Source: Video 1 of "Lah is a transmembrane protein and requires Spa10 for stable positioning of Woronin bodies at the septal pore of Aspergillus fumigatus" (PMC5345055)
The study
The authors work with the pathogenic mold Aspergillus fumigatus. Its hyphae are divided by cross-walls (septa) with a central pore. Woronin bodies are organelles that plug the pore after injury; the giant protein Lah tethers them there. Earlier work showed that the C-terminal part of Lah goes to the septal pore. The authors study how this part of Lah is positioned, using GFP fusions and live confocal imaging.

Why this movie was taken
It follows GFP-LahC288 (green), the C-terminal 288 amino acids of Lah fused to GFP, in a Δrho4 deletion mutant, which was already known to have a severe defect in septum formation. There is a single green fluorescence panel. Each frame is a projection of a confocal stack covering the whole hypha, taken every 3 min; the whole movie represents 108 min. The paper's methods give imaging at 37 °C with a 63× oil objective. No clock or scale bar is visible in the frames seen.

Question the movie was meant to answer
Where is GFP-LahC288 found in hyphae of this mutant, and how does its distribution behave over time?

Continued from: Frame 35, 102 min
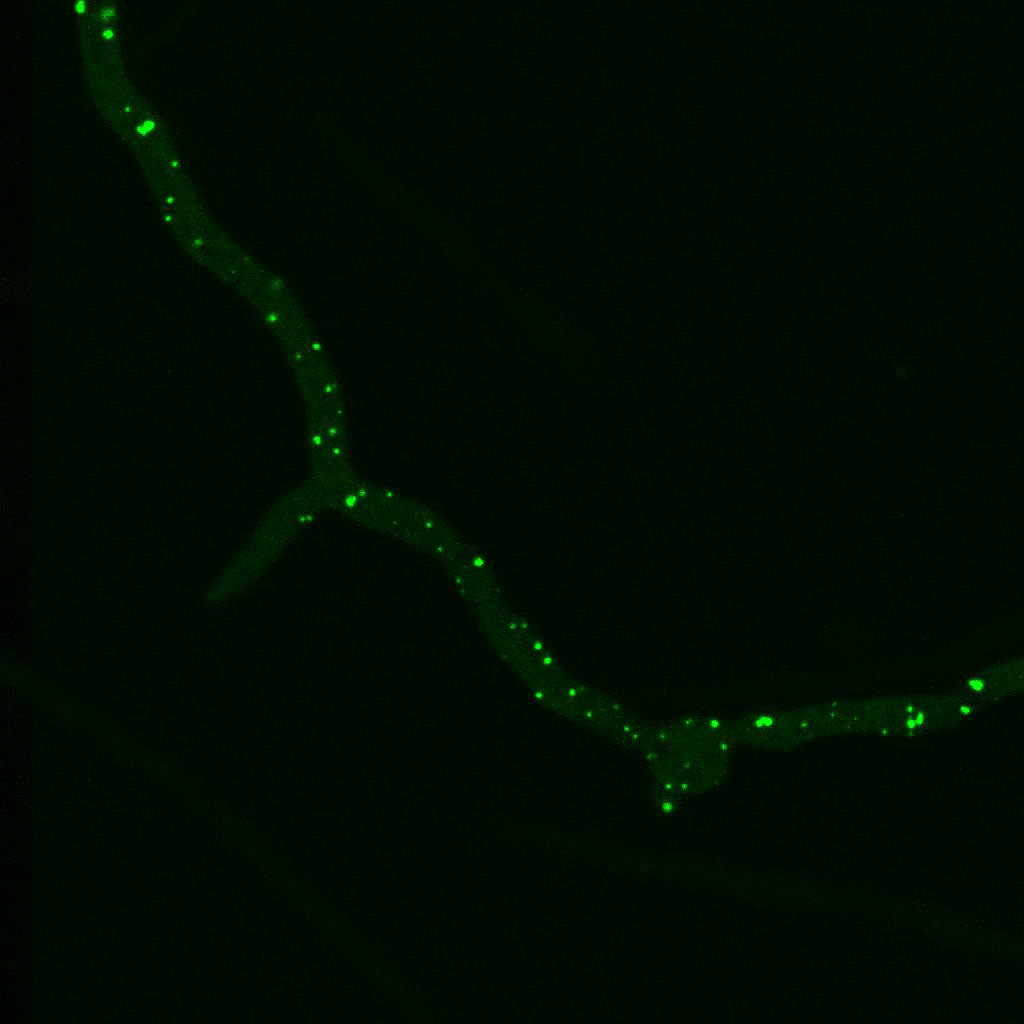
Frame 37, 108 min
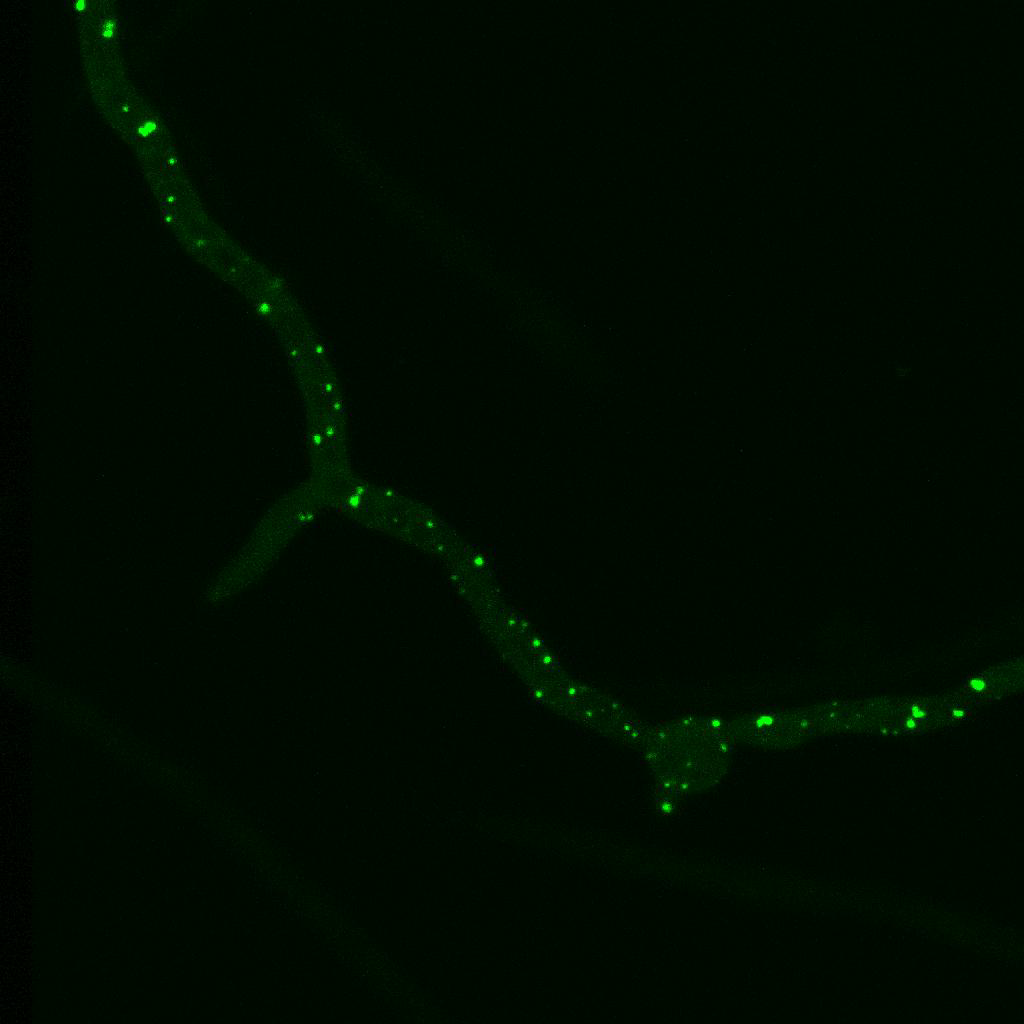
LahC288 assemblies are still meeting and regrouping at the end of the movie, without settling at any septum-like site. At the far end of the long hypha, the blurred large body has almost vanished by 105 min, and at 108 min a bright lobe appears against its compact neighbour. The lost material may have condensed again or moved back into the imaged depth, so fading here need not mean dissolution. At the branch point, the large body makes contact with a small neighbour. Just beyond it, one punctum disappears after 105 min as a faint one farther out brightens, perhaps because it moved there and joined. Another large body, one of those that had dimmed and recovered, steps away from the spore by 105 min and is bright again. Beyond the spore, the three-part cluster reshuffles into a joined pair and a separate punctum, while an outer punctum steps toward it.

The ragged body stays dim, a second body farther out has faded again, and the side-branch tip neither regains its spot nor lengthens. The two puncta at the branch base still touch as two distinct bodies. Over 108 min, LahC288 therefore assembles without visible septa but finds no lasting common position. Probably a septum, or a Rho4-dependent factor that accompanies it, normally captures these assemblies; this movie alone cannot separate the two.

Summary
In A. fumigatus, Lah tethers Woronin bodies at septal pores, and its C-terminal part goes to the pore. In this Δrho4 germling, GFP-LahC288 instead forms puncta throughout the hyphae over a weak cytosolic pool, many of them along the edges (0 min). Most assemblies hold position, with occasional abrupt hops of up to about two hyphal widths in either direction. Neighbours move independently, which argues against bulk flow.

The protein gathers into fewer, larger bodies: about 125 distinct puncta at the start become about 70 by the end, after allowing for a loss of roughly a third of the diffuse signal, mostly probably bleaching. A large body beyond the branch point absorbs a small one by 27 min, another beyond the spore gains a traveller by 33 min, and two large puncta beyond the spore join by 93 min after lying side by side. Contact is not always fusion: a pair beside the branch point touches from about 36 min, overlaps at 57 min, then parts by 78 min. Some bodies dim instead: the side-branch tip loses its spot by about 57 min, and several bodies in the long hypha fade from 66 min. Some of these brighten again, while others stay faint at 108 min. The side branch never visibly lengthens.

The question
In this mutant GFP-LahC288 is found in scattered, often peripheral puncta of varied size plus a diffuse pool, with no septum-like band at any time. The puncta move locally, cluster, sometimes fuse, and sometimes fade, without reaching a common stable site. The movie answers where the protein is and how it behaves clearly for this germling: 0 min shows the scatter, 24 to 33 min the hops and joining, and 87 to 108 min the continuing regrouping. It answers only partly why. With no wild-type comparison, septum marker or membrane marker, it cannot separate loss of the septum from loss of a Rho4-dependent factor, or prove cortical attachment. Signal loss and the absence of visible branch growth also leave room for imaging stress.

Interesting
1. Individual bodies in the long hypha dim within about 20 minutes while others stay bright, and some recover. This could mean locally regulated exchange with the cytosol. Confidence is high that neighbours differ, low for real protein loss or reversibility, because faded bodies look blurred and one seems to reappear, as depth shifts would cause. FRAP and full z-stacks with a reference fluorophore would test it.

2. Touching assemblies sometimes merge and round up, yet the branch-point pair stays distinct for about 40 minutes before parting, and two puncta at the branch base stay paired but distinct from 51 to 108 min. They may be viscous condensates, sticky aggregates, or bodies held by membrane. Confidence is high for slow, selective joining, low for its physical nature. Faster super-resolution imaging, two-colour mixing and a membrane marker would help.

3. The non-elongating side branch loses all its puncta except a few at its base, including its tip spot, while the short outgrowth keeps one. In Neurospora the related protein LAH-2 sits at both the hyphal apex and the septal pore rim [PMC2690989], so the tip spot might reflect apical targeting that depends on polarity or growth state. Confidence is moderate for the loss, since the branch's diffuse signal also falls faster than elsewhere and its edges blur, as if it were leaving the imaged depth; it is low for the cause, from one branch. Imaging many tips with polarity markers, and disrupting actin or microtubules, would test it.

